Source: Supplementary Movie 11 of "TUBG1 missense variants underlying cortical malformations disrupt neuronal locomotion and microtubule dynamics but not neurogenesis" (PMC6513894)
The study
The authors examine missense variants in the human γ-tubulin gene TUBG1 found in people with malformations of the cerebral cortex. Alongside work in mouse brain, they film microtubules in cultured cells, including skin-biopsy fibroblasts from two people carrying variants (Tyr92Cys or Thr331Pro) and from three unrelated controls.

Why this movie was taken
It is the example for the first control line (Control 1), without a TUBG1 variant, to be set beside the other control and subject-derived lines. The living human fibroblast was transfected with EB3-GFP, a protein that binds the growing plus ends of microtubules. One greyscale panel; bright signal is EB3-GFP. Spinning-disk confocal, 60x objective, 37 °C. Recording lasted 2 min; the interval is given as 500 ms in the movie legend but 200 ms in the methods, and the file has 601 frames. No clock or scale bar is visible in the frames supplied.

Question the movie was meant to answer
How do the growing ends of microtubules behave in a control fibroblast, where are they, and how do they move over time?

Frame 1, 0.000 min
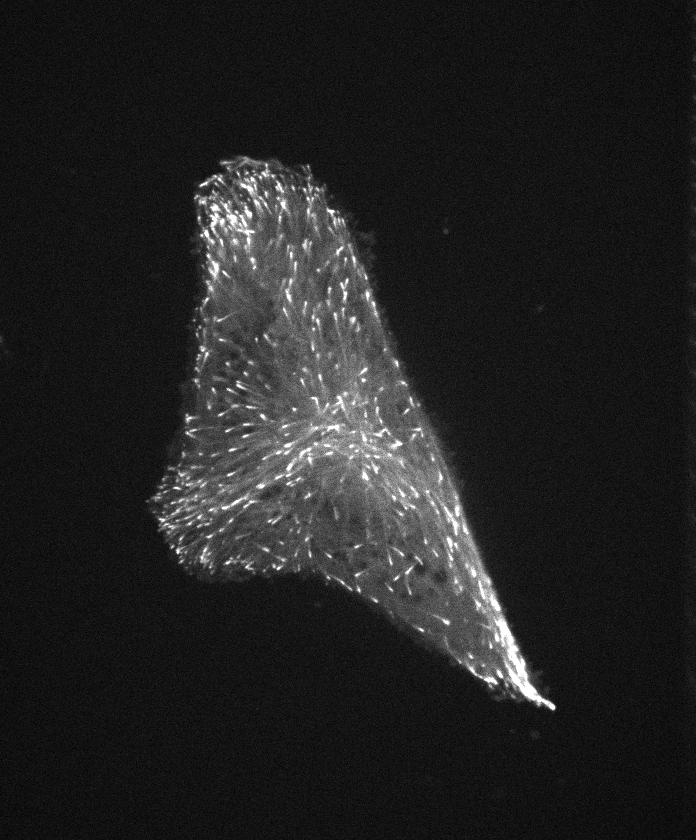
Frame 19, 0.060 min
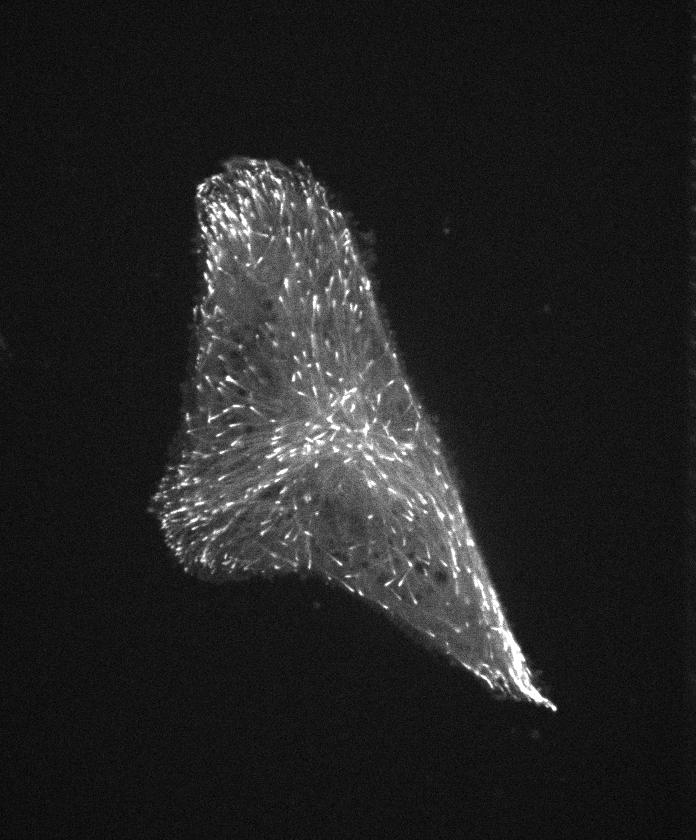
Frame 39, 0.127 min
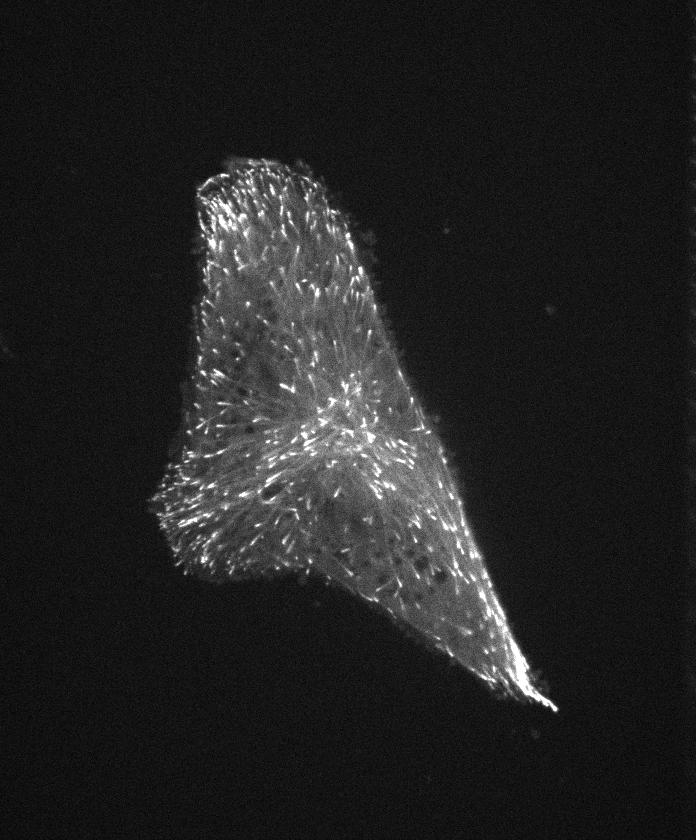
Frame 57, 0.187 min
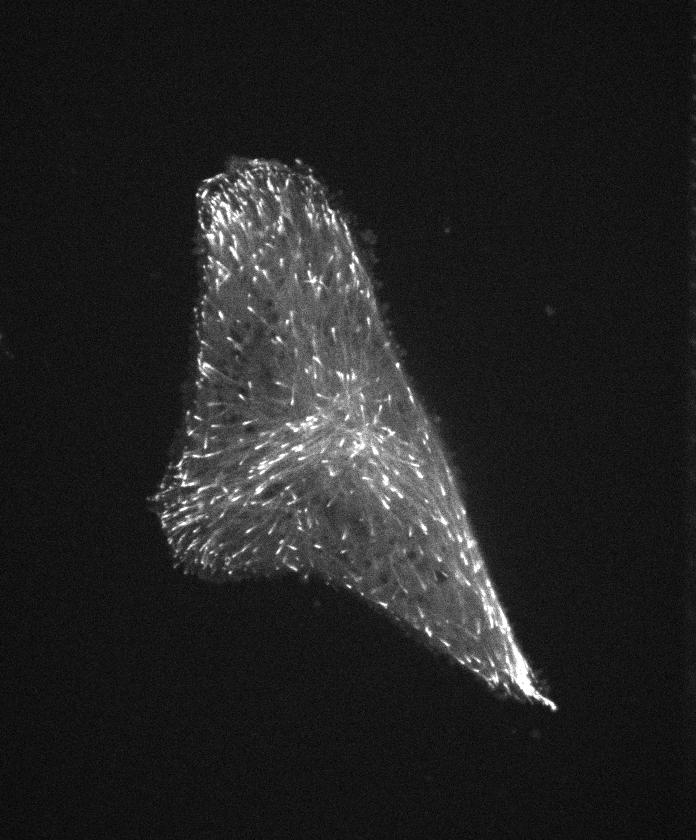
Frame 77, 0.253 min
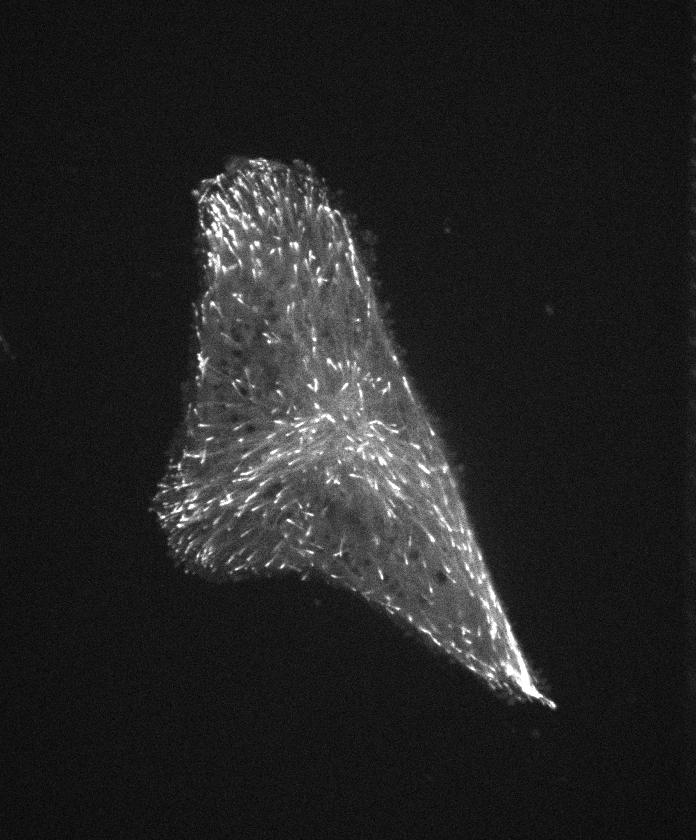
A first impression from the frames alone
Plus-end growth slows by about one fifth in an otherwise steady array. Earlier tracking in the summary gives a fall of about 20% from first to last, with smaller falls in the Control 2 and 3 cells; stills alone cannot show this. The layout stays radial, so elongation slows without array collapse. Published work shows blue light can slow EB1-marked ends; here the cause is inference: light dose, cooling, less free tubulin, or altered regulators. It matters because control and variant speeds would depend on when in the recording they were measured.

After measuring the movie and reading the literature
Microtubule growth slows during a two-minute recording
In all five skin-cell films opened (three control lines, two patient lines, one film each), the growing tips of microtubules moved 14 to 29 percent slower in the last quarter of the film than in the first; why they slow was not tested.

The cause of this slowing could not be tested: there is no dark pause, dose series, temperature log or frame time stamp. What is seen is that microtubule plus ends advance less per frame as the films proceed, in 5 of 5 fibroblast films.

In the Control 1 film, 3,573 directed tracks give median speeds falling from 0.893 to 0.712 pixels per frame between first and last quarters, ratio 0.80 (0.76-0.83 by resampling tracks of one cell). Long tracks fall likewise (0.999 to 0.771), and 21 of 21 subregions are slower. A detection-free correlation agrees in 74 of 85 tiles, as do 4 of 4 hand-placed kymograph lines. Dimming early frames artificially does not lower measured speed in 3 of 3 films tried.

The size is less certain than the direction. Matching comet brightness cuts the fall to 13%, appearing only from the third quarter. Without track filtering it is also 13%, and Control 3 then shows no fall in its median. Control 2 recovers slightly in the last quarter.

The ratio is 0.86 in both other controls and 0.79 and 0.71 in the variant films. One HeLa film shows no fall, a weak null because motion is slow and the film short.

In 3 of 3 controls, new growth episodes per frame and their durations stay flat, which argues against a changing frame interval. In 2 of 2 variant films births fall, as that artefact would predict, and a direct clock test from comet decay was inconclusive. Two cells in the Thr331Pro field, differing about 1.5-fold in brightness, slow with overlapping intervals. This suits a field-wide cause and not damage scaling with EB3-GFP. I put imaging light at about 55% and cooling at about 25%. Against light, fluorescence loss does not rank with slowing.

The source paper gives one mean velocity per line and does not split it by time; Reporting Summary and Source Data were not seen. The drift within films, 14-29%, is similar in size to the gap in Fig. 4g (about 0.48-0.57 against 0.41 um/s, by eye). This leaves the published difference standing if comets were sampled evenly over time, which the passages read do not state.

The nearest paper opened, PMC9917429, measures growth before and during blue light, in control cells too, with values I could not read. What is left as new is modest: the size and course of slowing in these five films, and a practical reason to plot speed against time in the recording.

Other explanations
1) Cooling or thermal drift (about 25%): also field-wide and line-independent; Methods state 37 C, no log. Not excluded, and the two-cell test does not separate it from light. 2) Frame interval shortening during the film (about 8%): should lower births per frame and lengthen tracks in frames. Flat in 3 of 3 controls (births 673 to 701, 465 to 475, 561 to 569), but births fall in 2 of 2 variant films (417 to 380, 416 to 366) and tracks lengthen in Thr331Pro (20.5 to 23 frames), as this rival predicts. The direct test, comet decay in space versus time, was inconclusive: main spatial ratio 0.99 [0.87-1.15], which leans toward the rival, temporal 1.01 [0.84-1.21], which leans against it. 3) Dimming or detection bias (about 3% as the whole cause): degradation test goes the other way in 3 of 3 films, not run on Controls 2 and 3; brightness matching and unfiltered tracks shrink the fall, so it may contribute to the size. 4) Focus drift (about 4%): not measured; would need similar drift in five films. 5) Intrinsic change, for example less free tubulin or altered regulators (about 5%): not tested.

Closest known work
Nearest opened: PMC9917429 (passages): blue light attenuates microtubule growth in cells with engineered light-cleavable EB1; growth before and during blue light is also plotted for control cells, but I could not read those values, so a fall in its controls may already be published. Different: engineered EB1, step exposure. PMC8606533 (passages): EB3 comets in cultured cells, cells with significant bleaching discarded; passages read do not report a fall within a recording. PMC8718804 (passages): blue light changes PC3 cell motility, biphasic with intensity; no microtubule speed in the passages read. PMC10620154 (abstract only): imaging light prolongs mitosis. Two recalled leads were not open, so nothing rests on them. Left as new: only the size and time course of slowing in five routine EB3-GFP fibroblast films of this study.

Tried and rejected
Comet length as a clock-free ruler: tail-decay ratio matched speed in main and Thr331Pro (0.80, 0.78) but was 0.92-0.95 in the other three; with saturated comets excluded and bootstrapping, spatial ratios were 0.99, 0.80, 1.11, 1.09, 1.02 and temporal 1.01, 1.29, 0.95, 1.01, 1.18, with wide intervals. Does not support, and does not exclude, a timing artefact. A check returned nothing and was split and rerun. HeLa loose and tight linking: neither shows a fall. An apparent link between bleaching and slowing: no such ranking. A genotype difference in slowing: not claimable from one film per line.

